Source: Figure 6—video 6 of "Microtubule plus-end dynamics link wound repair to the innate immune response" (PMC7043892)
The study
The authors use a short pulse (1–3 s) of a 405 nm laser to make a small wound, about 2 µm across, in the epidermis of living young adult worms immobilised with levamisole. The lateral epidermis is part of one large multinucleate cell, hyp7. They film the cytoskeleton, membranes, vesicles and signalling proteins around the injury.

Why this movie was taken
It is one of a set following vesicle markers after wounding. The worm carries a single-copy dpy-7p::GFP::RAB-11 transgene, expressed in the epidermis; no other genetic change or RNAi is stated. RAB-11 marks recycling endosomes, shown here in greyscale (brighter means more GFP). Single panel, spinning disk imaging. The printed clock is min:s and runs from 00:00 to 20:00, with about 81 distinct frames, so roughly 15 s apart (inferred). The caption says an asterisk marks the wound, but none is visible in the first or last frame. No scale is given. Whether 00:00 is just before or just after the pulse is not stated.

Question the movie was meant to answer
Does the distribution of RAB-11-labelled vesicles change after a laser wound, and if so, where and when?

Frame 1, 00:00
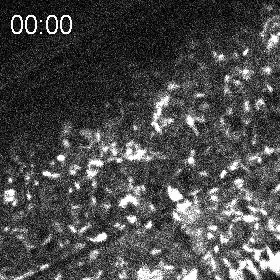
The epidermis here is mostly hyp7, a thin syncytium beneath the cuticle whose nuclei share one cytoplasm, so vesicles anywhere nearby could in principle be sent to a wound. RAB-11 is a small GTPase that, when GTP-bound, sits on recycling endosome membranes and recruits motors and tethers that return internalised membrane and proteins to the cell surface, often near the apical side. GFP::RAB-11 therefore reports where this recycling pool sits, not whether vesicles are fusing. A laser puncture breaks the plasma membrane and lets calcium in. In other cells, such damage draws internal membrane to the site for patching or for replacing lost surface, and the experiment asks whether the recycling pool responds this way.

At this moment the pool looks dispersed: the epidermis holds many separate puncta, short tubule-like or chained elements and a few larger clusters, over a weak haze that is probably cytosolic or unresolved GFP::RAB-11. The vesicles are uneven, denser toward one side and absent where the tissue probably leaves the focal plane or the body ends. The largest bright masses may be clustered endosomes, though deeper gut autofluorescence could contribute. No ring or focused accumulation marks a wound, so this frame serves as a baseline, either before injury or too early for a visible response.

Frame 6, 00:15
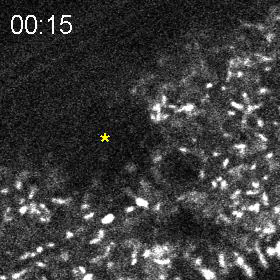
The epidermis has probably just been punctured: the wound asterisk first appears now, which makes 00:00 more likely the pre-injury baseline. RAB-11 endosomes have not gathered at the site. Instead, the surrounding cytoplasm is depleted of signal over an area far wider than a 2 µm wound, while hyp7 farther away still carries bright puncta and short rods. Inward of the mark lies a dim, rounded area poor in RAB-11, with no clear counterpart at 00:00.

Several processes could empty this zone. In the companion RAB-5 movie, signal also drops locally around the wound at 15 s while distant endosomes stay bright, and a PIP2 membrane marker is likewise lost over a large area, so bleaching by the laser or a real local response to injury is likely. Here the epidermis has also moved, so tissue sinking out of focus probably adds to the loss. Individual vesicles cannot be matched across this interval, so directed movement cannot be judged. What can be said is that recycling endosomes show no immediate patch or ring at the wound.

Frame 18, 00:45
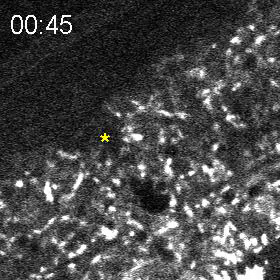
The epidermis around the wound is filling back in with RAB-11 endosomes. At 00:15 the zone beside the puncture was almost empty, and much of it stayed so at 00:30. By 00:45 puncta and short tubules lie close beside the mark, though none sit on it. This return makes lasting destruction of the endosomes a less likely cause of the earlier loss.

The worm slid inward between 00:15 and 00:30, by more than the width of the void described here, but the printed mark did not follow it. The mark is therefore only an approximate guide to the injured spot. From 00:30 the tissue is almost still. The diffuse haze returns together with the puncta, along a broad front rather than converging, so refocusing or recovery from bleaching explains the refilling at least as well as transport.

One area does not refill: a dark, rounded void inward of the mark, already dim at 00:15, is now sharp. It could be a nucleus or vacuole, but wounded epidermis in companion movies shows similar dark holes from 15 s, so it may be the damaged zone itself. The recycling pool forms no ring or patch at either place.

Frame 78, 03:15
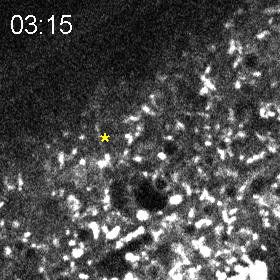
The recycling endosomes in hyp7 keep moving and changing shape, but they have not settled at the wound. A branched cluster beside the mark at 01:00 is gone by 01:30, and another gathers just below it near 02:00. By 03:15 only scattered puncta flank the mark, a few now on its formerly empty side, with no ring or patch. Such brief visits could be early recruitment, but similar clusters form and disperse far away, so ordinary trafficking explains them equally well.

The dark void inward of the mark holds its place and stays nearly free of signal while small endosomes around it rearrange, so much of this is probably real transport, fission and fusion. The void keeps its full size until about 02:30 and is slightly smaller by 03:15, when large, rounded endosomes lie along its border, possibly through clustering or fusion. A second dark body has become visible across a dark longitudinal line from it. Rods lie roughly parallel around 02:15–02:45, perhaps along microtubules, which run mostly along the body axis in lateral hyp7 (PMC5053806). If RAB-11 membrane contributes to repair in these first minutes, it does so without a stable visible accumulation.

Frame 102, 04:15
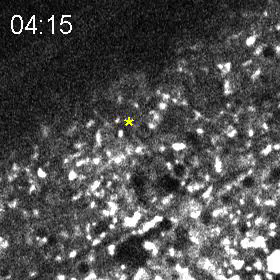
The dark void inward of the wound mark is shrinking as RAB-11 haze and puncta encroach on it. Its darkest part falls to under half of its 03:15 size by 04:15. The contraction starts before the worm moves, and the second dark body, across the longitudinal line, does not shrink with it, so a change of optical section alone is an unlikely explanation. A closing lesion would behave this way; a nucleus tilting out of focus remains possible.

Recycling endosomes also come closer to the mark, but only in passing. Puncta gather just inward of it at 03:30, and one or two touch it at 03:45 and 04:00. By 04:15 small puncta flank it without a ring or patch.

Around the void, the rounded endosomes seen at 03:15 give way to an elongated element by 03:30, then to smaller pieces, which suggests tubulation and fission or regrouping. A rod along the longitudinal line, beside the second dark body, persists throughout, so some endosomes are probably held by a stable structure. After 04:00 the void, the large bright mass and the mark all shift together, so the worm slid.

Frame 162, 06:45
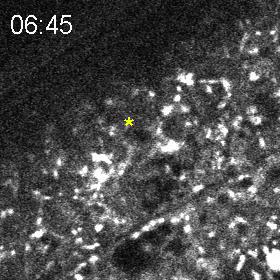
The recycling endosomes of hyp7 are gathering into fewer, larger clusters around the shrunken void rather than on the wound mark. A band of clusters forms between the mark and the void by 05:45. It condenses into a branched mass on one flank by 06:15 and a more compact one by 06:45, while another cluster on the mark's side of the void, present since 04:15, has become bulkier. Together they make a loose, incomplete arc around the void. Lasting about a minute, this is steadier than the earlier passing visits. It could be early staging of membrane at damaged cytoplasm, though tethering unrelated to damage would look similar.

Inside the void, a faint RAB-11 haze begins to replace the near-black interior. Small endosomes elsewhere thin out, consistent with clustering. The broad dimming at 05:30, when the void briefly looks larger again, reverses within 15 s and is probably a focal shift rather than membrane loss.

The persistent rod becomes a beaded row along the longitudinal line, beside the second dark body. Either endosomes have lined up on a stable boundary or a tubule is constricting into pieces.

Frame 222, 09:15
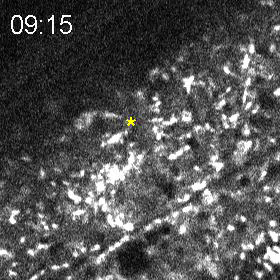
Recycling endosomes in hyp7 form a fuller rim around the region of the former void and become more tubular. By 08:30 rods and clusters line its flank, its side toward the mark and the longitudinal line on its far side, with gaps on the remaining side. The void itself has turned into a rounded, hazy, vesicle-poor zone with a small dark remnant at the void's position. The zone is therefore what the void left behind, as expected of cytoplasm refilling a lesion from its edge; a nucleus coming into a different focus is the main alternative.

Puncta or short tubules also touch the wound mark by 08:00–08:15. Rods on one flank point toward it at 08:45, and by 09:15 elongated elements approach from several sides. Microtubules converging near the injury could align them, but the tracks are unlabelled and rods elsewhere follow similar angles. No closed ring or patch forms at the mark itself.

The cluster between mark and void breaks up by 08:00, while the one on the flank opens into branches and loops and condenses again, so membrane is probably exchanged within a stable territory. The beaded row on the longitudinal line now extends far beyond the second dark body, favouring endosomes lined up on a long boundary.

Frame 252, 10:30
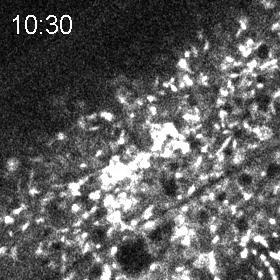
The recycling endosomes of hyp7 are massing along the rim of the former void, between it and the wound mark, still without covering either. The elongated elements that approached the mark at 09:15 do not build into a ring there. They rearrange by 09:45, and a thin strand reaching the mark at 10:00 is gone by 10:15. Meanwhile a new cluster forms on the mark's side of the hazy zone by 09:45 and enlarges. The flank cluster fragments by 10:00, reappears as a loop by 10:15, and by 10:30 the two nearly join into a broad band around that side of the zone.

The second dark body across the longitudinal line holds its place, so the tissue is still, and the wound mark, no longer shown after 10:00, would lie just outside this band. Clustering begins before the whole epidermis brightens at 10:30, which suggests real gathering, though a focal change probably exaggerates the final jump. The zone's dark remnant keeps its position within the haze. Membrane gathering at the edge of a lesion would give this pattern; perinuclear clustering is not excluded.

The beaded row largely disperses by 10:00, but a dark line remains along its path, supporting a stable boundary rather than one long tubule.

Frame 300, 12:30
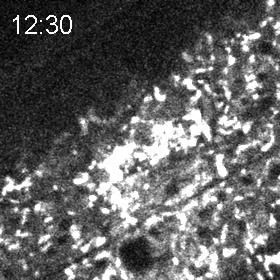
The recycling endosomes of hyp7 have joined into a broad, nearly continuous band along one side of the former void, after an unsteady build-up. The two clusters of 10:30 separate and loosen by 11:00, and short elements branch outward from the re-forming band at 11:30. One half is dense at 11:45–12:00, while the other stays fragmented until 12:30. Endosomes elsewhere also look thicker at 12:30, so focus or crowding probably exaggerates the final joining, but repeated reassembly in one place suggests tethering or continued delivery there.

The band curves around the hazy zone, and endosomes also line the dark longitudinal boundary on its far side, so RAB-11 membrane now borders most of the zone. The zone's interior is brighter than at 10:30 but remains only about half as bright as the rim. Its small dark spot is the dwindling remnant of the void, which has kept this position, rather than a newly revealed nucleolus. Accumulation at the edge with a slowly filling centre fits repair of a damaged area, although with no mark visible the zone cannot be proved to be the wound, and fusion is not reported.

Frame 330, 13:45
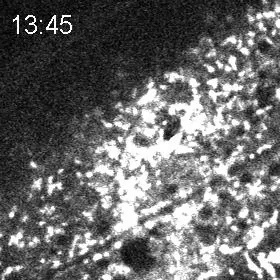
The recycling endosomes of hyp7 stay massed around the hazy zone, but the band of 12:30 opens into a mesh of clusters and loops. By 12:45 gaps appear within it. One near its outer edge persists to 13:45, changing outline, with endosomes pressed around much of its border. Small dark spots excluding RAB-11 lay close to this position in earlier minutes, so an organelle or vacuole outlined by the gathering is plausible. It lies inward of the last marked point, so it could also be part of the injury, but without the mark it cannot be called a wound ring.

From 13:15 elongated endosomes also line the outer side, partly enclosing a second hazy patch by 13:30–13:45. The pool may be spreading outward through delivery or branching, though a slightly different focal depth could reveal them too.

The hazy zone is still the dimmest part of the mass, but it continues to brighten, and its dark remnant is now tiny. Endosomes extend along its flank to the longitudinal boundary. The order, rim first and interior later, favours filling of a damaged area over a fixed perinuclear compartment without excluding it. Endosomes also thicken beyond the boundary by 13:45, so clustering is not confined to this zone.

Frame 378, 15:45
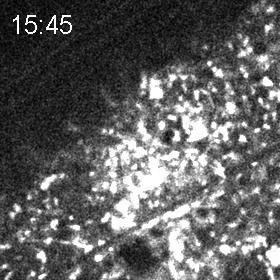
The recycling endosomes of hyp7 are now filling the former void as the rim breaks up into compact clusters. The stretch of the band between the outer gap and the hazy zone thins from 14:15 and is in pieces by 15:45. Endosomes and haze spread over the zone, whose last dark remnant disappears by about 15:30, and its centre becomes nearly as bright as the rim. The neighbouring dark body across the longitudinal boundary keeps its size, so the loss of the remnant is unlikely to be only a change of optical section. Membrane moving inward over a closing lesion would explain this order; endosomes passing above a nucleus would also cover it.

A dense cluster on the gap's inner side persists throughout. A row of elements extends from it at 14:15 and is mostly puncta by 15:45, which suggests exchange around a stable tethering site, perhaps along a track. The gap keeps its place, largest around 14:15–14:45, and looks much smaller at 15:45, but endosomes dim broadly in that frame, so a focal shift probably contributes.

Endosomes line the longitudinal boundary more continuously, so accumulation still follows structures besides the injury.

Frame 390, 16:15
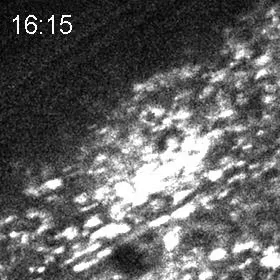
The recycling endosomes of hyp7 are regrouping from separate clusters into one dense mass over the former void. By 16:00 clusters and small loops bridge the space between the gap's inner cluster and the older mass, and the centre of the once-empty zone has become brighter than the surrounding rim. By 16:15 they form a nearly continuous patch, elongated along the longitudinal boundary. The 15:45 break-up was therefore brief, and the former rim has given way to a filled patch, as if delivery or tethering had moved inward.

Nearly all endosomes also look stretched along this axis at 16:15, even far away, so worm movement during the exposure probably exaggerates the merging. Short rods along the boundary were already aligned at 16:00, however, so some probably follow cytoskeletal tracks or the boundary itself.

The outer gap does not simply keep shrinking: a dark pocket with a bright endosome at its inner edge remains, which weakens closure as the explanation for 15:45. A perinuclear compartment fits less well now that RAB-11 covers the zone's centre, unless the optical section has risen above a nucleus. No separate wound ring is identifiable.

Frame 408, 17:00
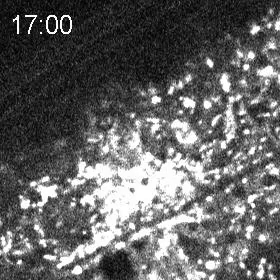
The recycling endosomes of hyp7 are concentrating into a denser patch over the former void. The mass seen at 16:15 survives at 16:30, when individual endosomes are sharp again, so it was not just blur from a moving worm. The common stretching was mostly such blur, since many endosomes away from the boundary now appear as puncta or variously angled rods. The densest part expands between 16:00 and 17:00, whereas the outer limits of the accumulation change little, so the patch grows mainly by filling in. By 17:00 it encloses small dark holes, possibly organelles or spaces excluding RAB-11. Continued delivery and tethering would explain this, but saturation hides whether endosomes have fused.

The dark outer pocket stays visible through 16:45, then loses its clear outline. Endosomes may have covered it, but the worm slides back and forth during this interval, so closure of that pocket cannot be inferred. The boundary row becomes nearly continuous by 17:00, supporting a lasting track or membrane edge. A curved cluster and a column farther from the patch appear at 17:00, and their persistence is unknown. No wound ring is identifiable.

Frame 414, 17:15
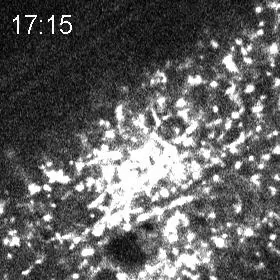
The recycling pool of hyp7 holds together as a dense patch while its edges turn more tubular. The dark body across the boundary, the flanking cluster and the patch all shift outward together, so the worm slid, and the patch's new position is not transport. Relative to those landmarks it neither advances clearly nor disperses, which favours tethered membrane.

Its margin does remodel: rods now project from its inner flank, and on the outer side slender elements join it and partly enclose a rounded, vesicle-poor pocket. Relative to the tissue, this pocket lies about where the gap opened earlier, so it is probably the same organelle-like or damaged space re-outlined by endosomes, rather than a new structure. Tubules extending, endosomes lining up on tracks or a slightly different focal depth could sharpen its edge. With no wound mark it cannot be called a wound ring.

The two small holes become a slit and an irregular gap, so they may be spaces between packed endosomes rather than organelles. The boundary row persists but thins and breaks toward one end, and the distant column loosens.

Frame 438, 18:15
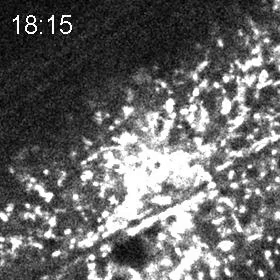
The recycling endosomes of hyp7 are lining up along long, nearly parallel paths while the dense patch holds. From 17:30 the boundary row sharpens into a long, continuous streak, with a second line running beside it across a narrow dark gap by 17:45. The same kind of dark longitudinal line, lined by RAB-11 endosomes on both sides, is present in unwounded epidermis of the companion movie. It is therefore probably a standing feature, perhaps the edge of the lateral seam, and the alignment is not by itself a wound response. Farther out, a thin, continuous strand appears at 18:00 and is a chain of rods by 18:15. A tubule breaking up would explain this, as would endosomes moving along a microtubule or a slight focal change.

The patch broadens toward the boundary at 18:15 as the worm shifts slightly, so delivery and a changed optical section may both contribute, and saturation hides its internal traffic. Endosomes also mass across the boundary beside the second dark body, so gathering is not exclusive to the former void.

The rounded outer pocket is distinct again at 18:00, then loses its outline by 18:15 as clusters rearrange around it, which argues against a stable wound ring.

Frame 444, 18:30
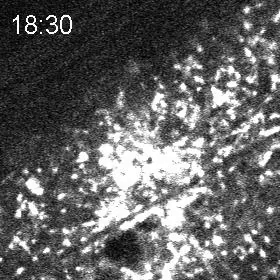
The dense recycling pool in hyp7 stays anchored while the looser endosomes around it regroup. The dark body across the boundary and the patch, with a small hole still inside it, shift together, so the worm slid again and the patch did not travel. The connection between the patch and the boundary row thins, with small gaps opening in it. The broadening toward the boundary at 18:15 was therefore partly transient, through endosomes dispersing or the optical section changing.

The chain of rods farther out has separated into differently spaced pieces within 15 s, beside a dark diagonal line. Endosomes moving along or falling off a lasting track would fit this better than one stable tubule. The boundary streak and the mass across it beside the dark body remain.

Outside the patch, one compact endosome is now part of a larger angular cluster, and others look hollow or surround small dark spaces. Clustering, vesicle swelling or a new focal depth could explain this. Several such loops occur apart from one another, so none can be identified as a wound ring.

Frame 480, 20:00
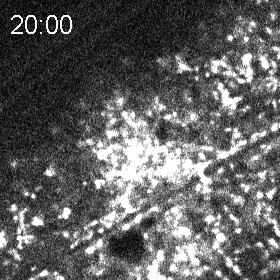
The dense recycling pool in hyp7 outlasts the looser gatherings around it. The mass across the boundary beside the second dark body, compact until about 19:15, loosens by 20:00, and the boundary streak thins to a beaded row. The patch persists over the former void, somewhat smaller and more granular by 20:00. Its membrane is therefore probably retained by tethering or steady exchange, although a focal change could contribute to the loosening.

Outside the patch, the angular cluster elongates, joins a branched network by 19:30–19:45, then separates into a forked piece, as expected if adjoining endosomes connect only briefly. By 20:00 a nearly continuous row runs from the patch along the dark diagonal line. Similar rows formed and broke up there earlier, which supports a lasting track.

Over the movie, RAB-11 endosomes shift from scattered to massed: first around a void seen just after injury, then over it once it has filled. Unwounded epidermis in a companion movie, only two minutes long, stays scattered, and RAB-5 endosomes mass at a marked wound on a similar schedule. Slow recruitment to the damaged area is therefore likely, but the mark lies to one side of the patch, and fusion is not shown.

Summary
The hyp7 syncytium shares one cytoplasm, so recycling endosomes could reach a wound from a wide area. RAB-11 recruits motors and tethers to them, and in epidermal wounds of this worm early endosome, late endosome and Golgi markers are recruited (PMC13762749). At 00:00 the GFP::RAB-11 pool is scattered. At 00:15 signal drops broadly around the newly marked wound and largely returns by 00:45; bleaching, a local response and tissue movement may all contribute. A rounded dark void inward of the mark, with no clear counterpart at 00:00, remains. It shrinks from about 03:00, turns hazy by 08:00, and its last remnant goes by about 15:30. A neighbouring dark body across a longitudinal boundary keeps its size from about 04:00. Endosomes only pass by until about 04:15, cluster around the void from 05:45, form a broad band along its rim by 12:30, then cover it and condense into a dense patch by 16:15–17:00 that lasts to 20:00. This order, rim first and centre later, suggests delivery to a local tether around a closing damaged zone. Neither tracks, fusion nor membrane sealing was imaged.

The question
The movie answers largely. RAB-11 distribution clearly changes: scattered at 00:00, a band at 12:30, a dense patch at 17:00 and 20:00. The response is slow, with sustained clustering from about 6 min, massing after about 10 min and filling of the centre at about 15–16 min. The patch sits over the early void, and the wound mark projects to its outer margin. The mark did not follow the worm's slide after 00:15, and disappears after 10:00, so it locates the injury only roughly; the void is probably the damaged zone, though a nucleus is not excluded. Unwounded epidermis shows no massing in a companion movie, but that lasts only two minutes. RAB-5 endosomes, filmed for 20 min, gather beside a marked wound from about 6–7 min and over it by about 10 min. Wound-directed recruitment is therefore likely, though not proved in this animal.

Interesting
1. Endosomes first border the void and then fill it, while a neighbouring dark body stays dark. The sequence is fairly certain; that the void is the lesion is probable. Add a wound-site membrane marker and a nuclear marker, move the wound, and take z-stacks.

2. Endosomes line a dark longitudinal boundary and a diagonal line, and rows re-form there. Unwounded epidermis has a similar lined boundary, so it is probably a standing structure, perhaps the seam edge; lateral microtubules also run mostly along the body axis (PMC5053806). The alignment is fairly certain; its basis is a guess. Co-image tubulin and a junction marker, then disrupt microtubules.

3. The accumulation builds over minutes and persists, which seems late for a first emergency patch. RAB-11 may instead supply later surface replacement or retrieve repair membrane. The slow build-up is fairly certain; its function is speculative. Combine RAB-11 with a pH-sensitive exocytosis reporter and a membrane-integrity dye, and deplete RAB-11 acutely before or after wounding.

